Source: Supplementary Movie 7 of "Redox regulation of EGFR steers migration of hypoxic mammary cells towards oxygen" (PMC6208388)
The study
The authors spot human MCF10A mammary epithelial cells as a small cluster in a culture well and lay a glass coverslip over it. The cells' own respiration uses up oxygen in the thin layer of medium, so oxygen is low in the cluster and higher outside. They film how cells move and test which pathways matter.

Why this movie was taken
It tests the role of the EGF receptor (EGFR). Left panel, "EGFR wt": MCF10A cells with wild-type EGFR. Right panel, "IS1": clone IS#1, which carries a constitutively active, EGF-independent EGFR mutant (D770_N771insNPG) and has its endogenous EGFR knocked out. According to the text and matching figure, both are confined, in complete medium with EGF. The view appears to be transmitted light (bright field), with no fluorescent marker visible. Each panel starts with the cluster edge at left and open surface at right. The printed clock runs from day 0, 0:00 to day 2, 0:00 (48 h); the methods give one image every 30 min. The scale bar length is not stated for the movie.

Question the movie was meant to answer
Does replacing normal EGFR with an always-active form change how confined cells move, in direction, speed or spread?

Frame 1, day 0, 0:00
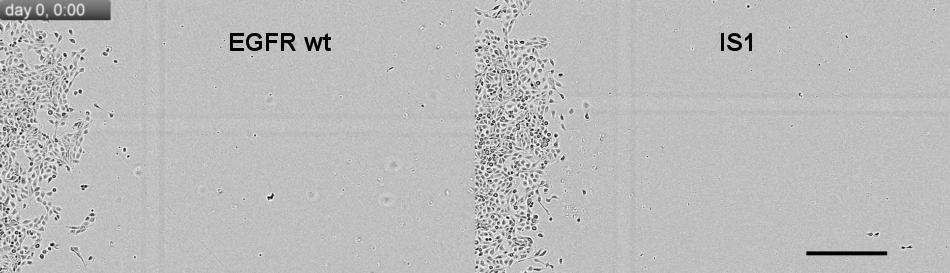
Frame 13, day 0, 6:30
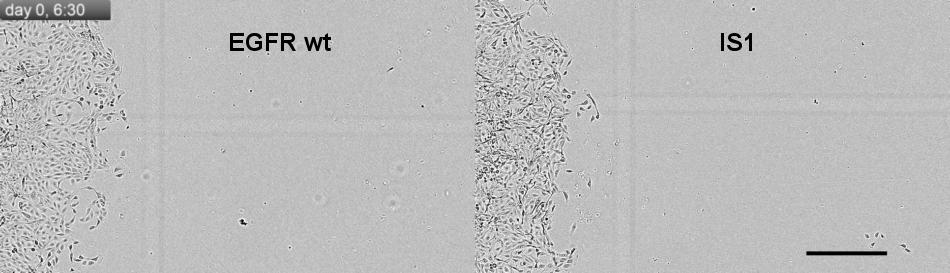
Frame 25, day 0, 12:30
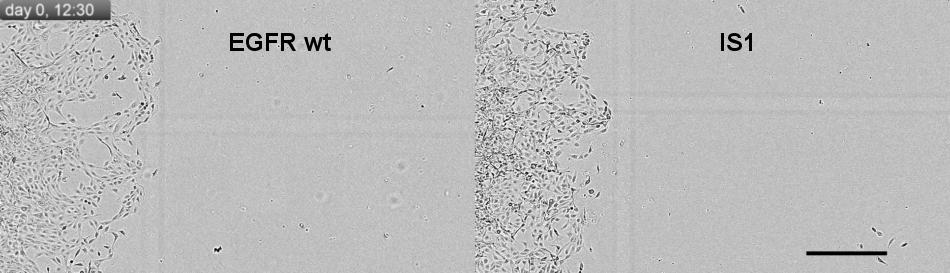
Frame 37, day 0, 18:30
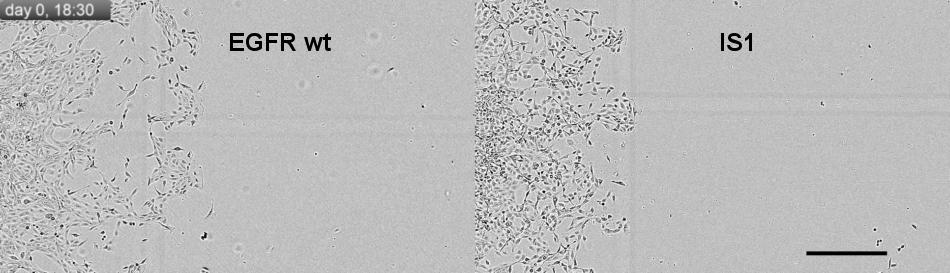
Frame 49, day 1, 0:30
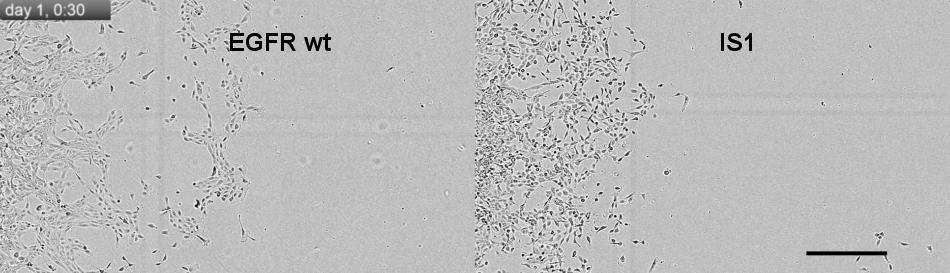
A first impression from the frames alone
IS1 pioneers barely advance while isolated, then move outward once cells from the margin reach them. Seen in frames: a handful of cells ahead of the margin change shape and grow into a small arc by 6:30, but their outer limit hardly shifts for about 8 h. By 5:30 a thin cell or process spans the space back to the margin, and by about 8:30-10:00 the margin has joined them. Only then does the tip advance steadily (11:00-14:00). Inference: outward bias may need a minimum local cell mass, as expected if cells must respire enough oxygen away behind them to make a gradient. Pulling through new contacts, or contact-induced polarity, could also do it. The notes describe the joining but not that outward movement begins only afterwards.

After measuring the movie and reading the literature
Stray cells wait until the crowd catches up
A few mutant breast cells lying ahead of a colony gained little ground for about eight hours and then moved out at the colony edge's own speed once it reached them, but one uncovered control group did the same and other stray cells set off without being joined, so this does not show that cells need a minimum number or contact to sense oxygen.

What could not be tested comes first: oxygen was not imaged in these cells, contact was not blocked, and the unconfined panel has no trackable isolated cells close to its margin. Cause therefore stays open.

A few IS1 cells lie ahead of the margin where a tongue later forms. Their outer limit gained only 4 px net (about 25 µm) in 8 h, then 20 px in the next 5.5 h. That much of the observation holds. It is less clean than described: the cells drifted outward 7 px in the first 3.5 h, and a margin cell touched them at about 3:30, well before the steady phase; the outward excursion that followed was undone by 7 h. Steady advance follows arrival of the bulk margin and matches that margin's own speed.

'Outward only after joining' fits 1 of 2 near IS1 groups. The second crept for about 10 h and then sped up while still separated. Over two movies, 7 of 7 groups followed held or crept first. Onsets were staggered: about 8 h for the IS1 tongue and a wild-type stray, about 27 h for 2 of 2 far islands in the confined panel of Supplementary Movie 3. That argues against one clock delay for all cells.

Two results weaken the minimum-mass reading. First, the one near island in the uncovered panel also holds, is joined at 4-4.5 h and becomes a tongue tip; no coverslip-made hypoxia is expected there. It is a single case. Second, isolated IS1 bodies move outward after 20 h in 53 of 63 track segments. This also overturned my own first view that isolated IS1 cells have no outward bias. These segments are automatic, may repeat cells, and lose cells that return to the mass.

In confined wild type of Movie 3, isolated segments 100-200 µm from the mass went outward in 25 of 25 after 8 h, against 23 of 37 at 200-400 µm. This suggests that nearness of the front matters more than touching it. IS1, and wild type in Movie 7 after 20 h, do not show that dependence.

The paper does not plot strays (Figs 1 and 5). Its principles predict undirected cells beyond a gradient that falls from 10 to 1% oxygen within 100 µm. The nearest paper opened, PMC9667613, already says isolated cells wander, cluster and become immobile and that the gradient travels with the front. Only the timing of strays is left as new.

Verdict: partly confirmed observation, explanation not supported, low interest. Oxygen imaging with strays at set distances and set group sizes, covered and uncovered, would settle it.

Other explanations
1. Minimum local respiring mass in the pioneer group (first reader's reading), about 10%. For: 2 of 2 far Movie 3 islands had grown from 1-2 to about 5-8 cells before drifting. Against: the 1 unconfined island gives the same sequence; isolated IS1 bodies go outward after 20 h. Needed and not possible: set group sizes, oxygen map, blocked respiration.

2. Contact polarises or pulls the pioneers, about 15%. For: the IS1 tip jumps at frames 10-13 just after the chain forms; the wt stray sets off when its margin is adjacent; the unconfined island fits. Against: the IS1 jump was reversed by frame 15; the second IS1 group moves while separated; 2 of 2 far islands drift 50-160 px from the nearest large group; isolated outward segments.

3. Uniform clock delay, about 10%. For: outward migration 'as early as 4 h' in the paper; some fronts speed up in the first 10 h; IS1 isolated cells became outward-biased late (2 of 4 segments outward at 0-8 h, 53 of 63 after 20 h). Against: 2 far confined islands hold about 27 h in the same well where the near island moves from about 8-10 h.

4. Drift or flow artefact, under 3%: fixed speck and far cells stable.

5. Leader replacement: the later tip may include margin cells that passed the pioneers; identity at frames 15-20 is not certain at 30-min sampling.

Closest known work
Nearest: PMC9667613 (opened passages), same group. Cells within the self-made gradient go outward and the gradient travels with the front; isolated tumour/epithelial cells move randomly until they touch, then become immobile and divide as small clusters. This covers the hold. Left as new: only the timing of strays ahead of a front.
PMC6208388 (source, opened): same assay and principles, no stray timing.
PMC8378850 (opened passages): Dictyostelium under a coverslip; limited motion before a ring forms, then the ring follows a constant oxygen level. No joining analysis in the passages read.
PMC4196730 (opened passages): melanoma outward spread depends on density through a self-made LPA gradient; same minimum-number logic, other attractant.
PMC2913244 (abstract only): neural crest chemotaxis needs contact-dependent polarity, the known form of rival 2.
PMC4794234 (abstract only): self-generated gradients direct only a leading population.

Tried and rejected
Withdrawn after a longer per-track check: 'isolated IS1 cells show no outward bias'. It came from the first 20 h only and is false later. A check also defines the mass differently (any connected texture over 1500 px), so the gaps of checks are not identical.
Breakpoints by band scatter with small gains; no sharp common onset claimed. The automatic margin edge in a check (red traces) failed and is unused; early Movie 3 confined tip values of 145-149 are a distant body. Cluster following fluctuates with membership and its printout was cut off at the second IS1 group. Unconfined near-margin isolated segments: none available; far ones (64-300 px) 12 of 22 outward, 0.27 px/h, i.e. no bias. The far unconfined island widens both ways. The far IS1 group that is never reached was only viewed. Literature search for strays ahead of epithelial fronts gave nothing relevant.

